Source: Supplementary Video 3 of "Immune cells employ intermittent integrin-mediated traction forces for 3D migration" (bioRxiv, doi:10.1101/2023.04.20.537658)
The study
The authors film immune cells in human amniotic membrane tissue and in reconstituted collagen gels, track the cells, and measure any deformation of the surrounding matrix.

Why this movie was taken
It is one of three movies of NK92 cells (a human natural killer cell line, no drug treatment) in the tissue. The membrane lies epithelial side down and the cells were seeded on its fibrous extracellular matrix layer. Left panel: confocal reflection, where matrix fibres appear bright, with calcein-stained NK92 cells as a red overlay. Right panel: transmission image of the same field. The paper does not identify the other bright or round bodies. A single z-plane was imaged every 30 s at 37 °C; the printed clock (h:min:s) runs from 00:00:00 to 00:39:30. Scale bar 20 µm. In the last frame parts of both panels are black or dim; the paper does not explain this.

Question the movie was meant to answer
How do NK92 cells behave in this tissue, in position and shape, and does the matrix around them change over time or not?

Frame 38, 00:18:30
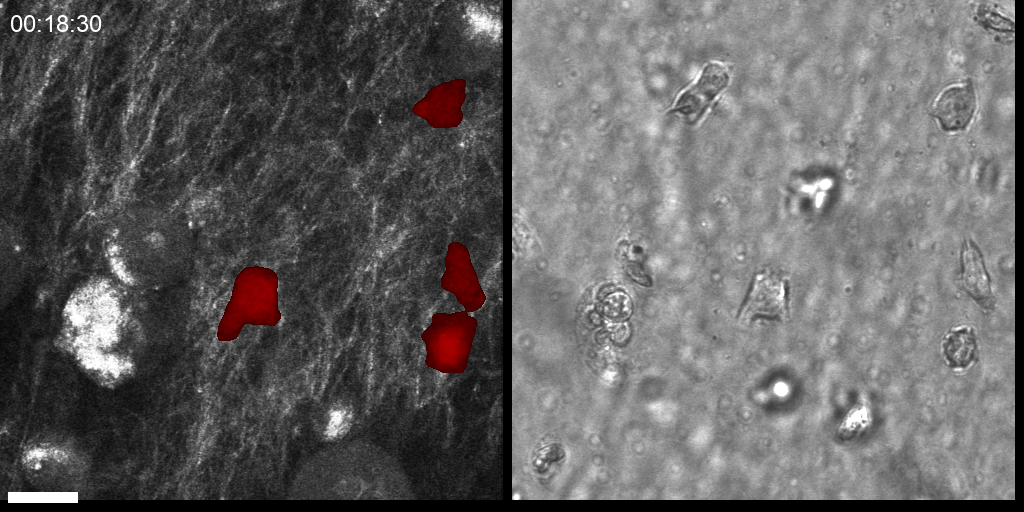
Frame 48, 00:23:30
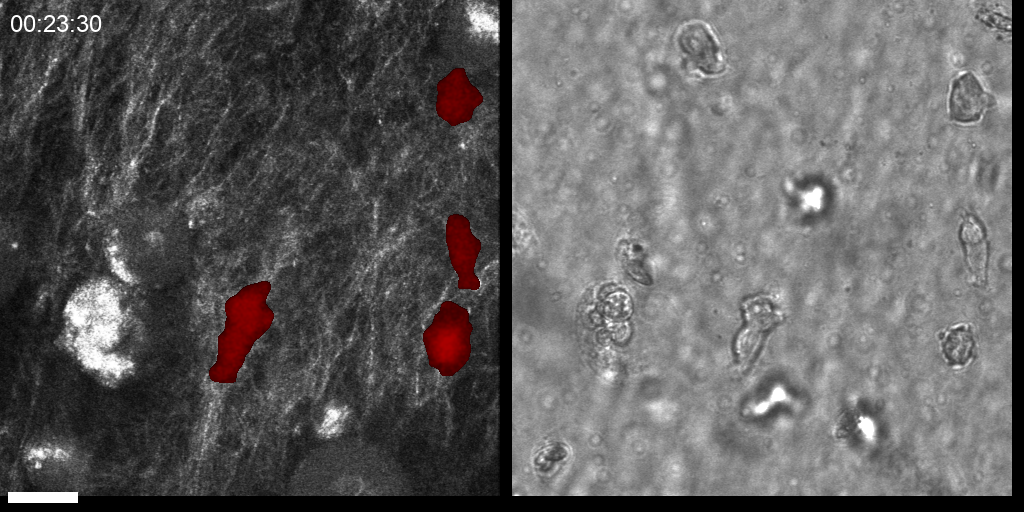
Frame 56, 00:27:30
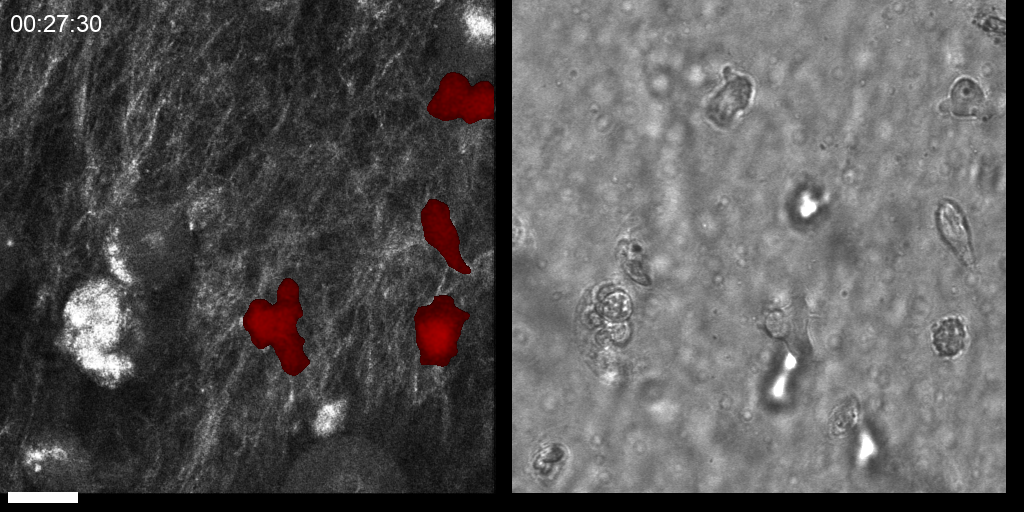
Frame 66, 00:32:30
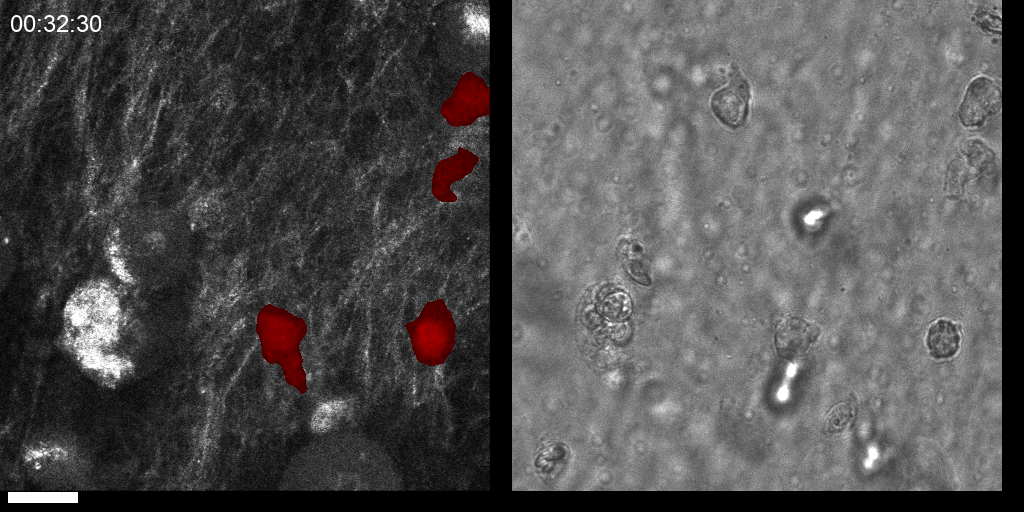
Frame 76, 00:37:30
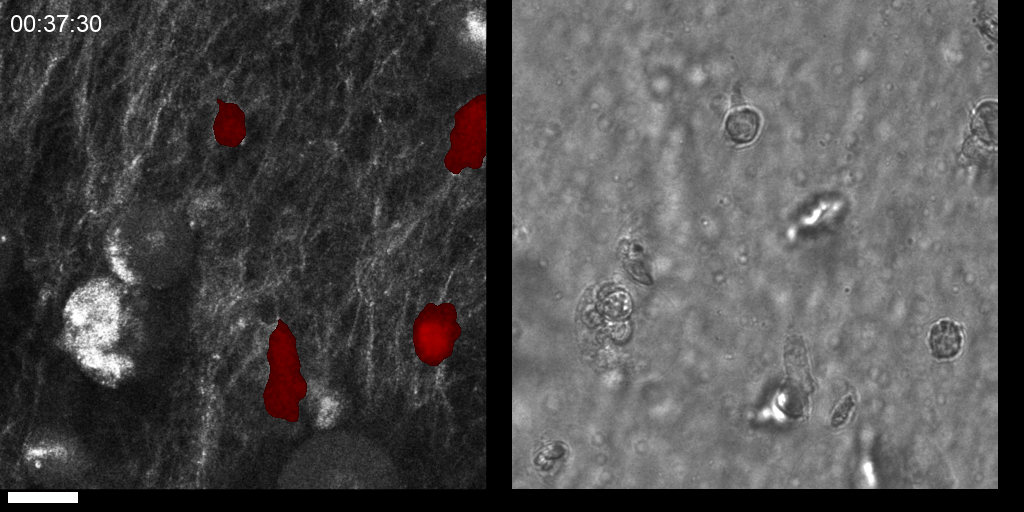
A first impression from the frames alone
Pull, release, then faster travel: an amoeboid-shaped NK92 cell appears to move by stick-slip. Seen: from 24:00 fibres on both sides converge on the teardrop-shaped newcomer, by up to about 2 µm by 26:30-27:00, while it crawls slowly. Between 27:30 and 29:00 the fibres spring back, the strand at its tail parts, and the cell speeds up from about 2 to 4.5 µm/min. Known: lymphocytes in 3D are usually described as low-traction amoeboid migrants. Inference: contraction loads an adhesive rear or a wedged nucleus, and release of that hold allows the faster run. The order of events is clear, but this is one cell and the cause is untested.

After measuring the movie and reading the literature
Killer cell pulls tissue, eases, then speeds up
One natural killer cell in human membrane tissue draws nearby fibres inward by 1-2 micrometres, eases off and then moves at least twice as fast for two minutes, a sequence the source paper already reports; most other easings we counted were not followed by a speed-up.

What could not be tested comes first. The cause of the speed-up, nuclear passage and release outside the focal plane cannot be examined in this movie. The test that could be run, whether release is generally followed by faster travel, came out against a general rule: mean speed rose after 2 of 8 releases in 5 tracked cells, and 2 of 11 fast runs had a release shortly before. Most of those releases were weak.

The named event is nevertheless real. A natural killer cell on the right draws the surrounding fibres towards itself. After subtracting drift of at most 0.2 µm, mean inward displacement rises from about -0.1 µm at 24:00 to 1.0 µm at 27:00, with control centres within 0.3 µm of zero. Tissue on the left and tissue below move in opposing directions, which neither drift nor refocusing would give. A reference-free measure shows the build-up and its reversal at frame 56. The cell then speeds up from 1-2 to about 5 µm/min, and from 2.3 to 4.2-4.6 relative to the nearby matrix.

Several measurements qualify the first reader's account. The cell was already slow before most of the pull. The tissue does not return to its start: it overshoots, and large displacements are present again by frame 64. Convergence about the moving cell stays 0.24-0.49 µm during the run, so traction may continue. The fading tail strand may have left the plane. The neighbouring rounded cell shifts too and stays shifted.

Stick-slip is therefore a loose name. The fastest travel comes about 1.5 min after the steepest release, and front and rear advance together over several frames with length and width roughly kept. That fits easing the pull and travelling on better than being flung by recoil, though 30 s sampling could hide a snap.

In the other tissue movies, Video 2 repeats the order once, with speed rising before release is complete; Video 1 does not clearly do so.

None of this is new. The source paper describes minutes-long pulls typically followed by faster migration, citing these movies, plots the sequence for one cell in Figure 1f-i and reports a 2 min lag over 52 cells in Figure 3c. Its inhibitor figures show motile-cell speed little changed in NK92 cells. The nearest outside relatives opened are slingshot migration of fibroblasts and nuclear recoil in tumour cells. What is left is one more example of a published finding and a timing detail from one cell.

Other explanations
(a) Literal stick-slip or recoil propulsion (about 0.08): for, the order of events and the fading tail strand; against, the fastest motion lags release by about 1.5 min, the rear advances 2.6-3.1 µm per frame for four frames with length kept, and 9 of 11 fast runs lack a prior release. A snap shorter than 30 s could be missed.
(b) Chance: ordinary speed fluctuation that happened to follow a real pull (about 0.2). For: 2 of 8 and 2 of 11. Against: this is the strongest release measured and the cell's fastest run, and the paper finds a 2-min lag over 52 cells.
(c) Nucleus wedged in a pore (cannot tell, about 0.2, can coexist): no dye; whole-cell width stays 8-9.6 µm through pull and release, unlike Fig. 1h.
(d) Neighbours pull (about 0.1 as main cause): the rounded cell 25-30 µm away shifts 3-4 µm left over frames 49-57 and does not come back; the central cell and bright bodies move matrix late in the window. For the newcomer: the field points at it and reverses as it leaves.
(e) Drift or focus change (below 0.03): checks.

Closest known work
Source preprint 10.1101/2023.04.20.537658 (opened): same cell line, tissue, measure and order of events. Left as new: only the timing detail that the run lags the release.
PMC6414652 (opened): slingshot migration of NIH3T3 fibroblasts and other mesenchymal-type cells in synthetic fibres; same stretch, release, run; there recoil and translocation are simultaneous.
PMC6627020 (opened): HT1080 tumour cells accelerate as a squeezed nucleus recoils; nuclear readout.
PMC10557721 (search result only): T cells switch between amoeboid and adhesive modes.

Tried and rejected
Newcomer lag correlation failed (missing values). Zero-lag strain rate against speed: r = -0.25 newcomer, -0.03 central cell, neither convincing. Video 1: r = 0.55 at 2 min lag but -0.54 at 5 min; its 95th-percentile displacement never falls while speed reaches 6.1; fast run at frame 33 had only -0.11 before it, just under threshold. Video 2 lag correlation 0.68 at 5 min is one event. Release threshold -0.12 per min was chosen by hand, about 2 SD in Video 2 but near 1.3 SD for the central cell. Fibres right of the newcomer could not be matched after frame 52; 'both sides' rests on left and lower patches. Could not be run: nuclear passage, drug response, 3D release.

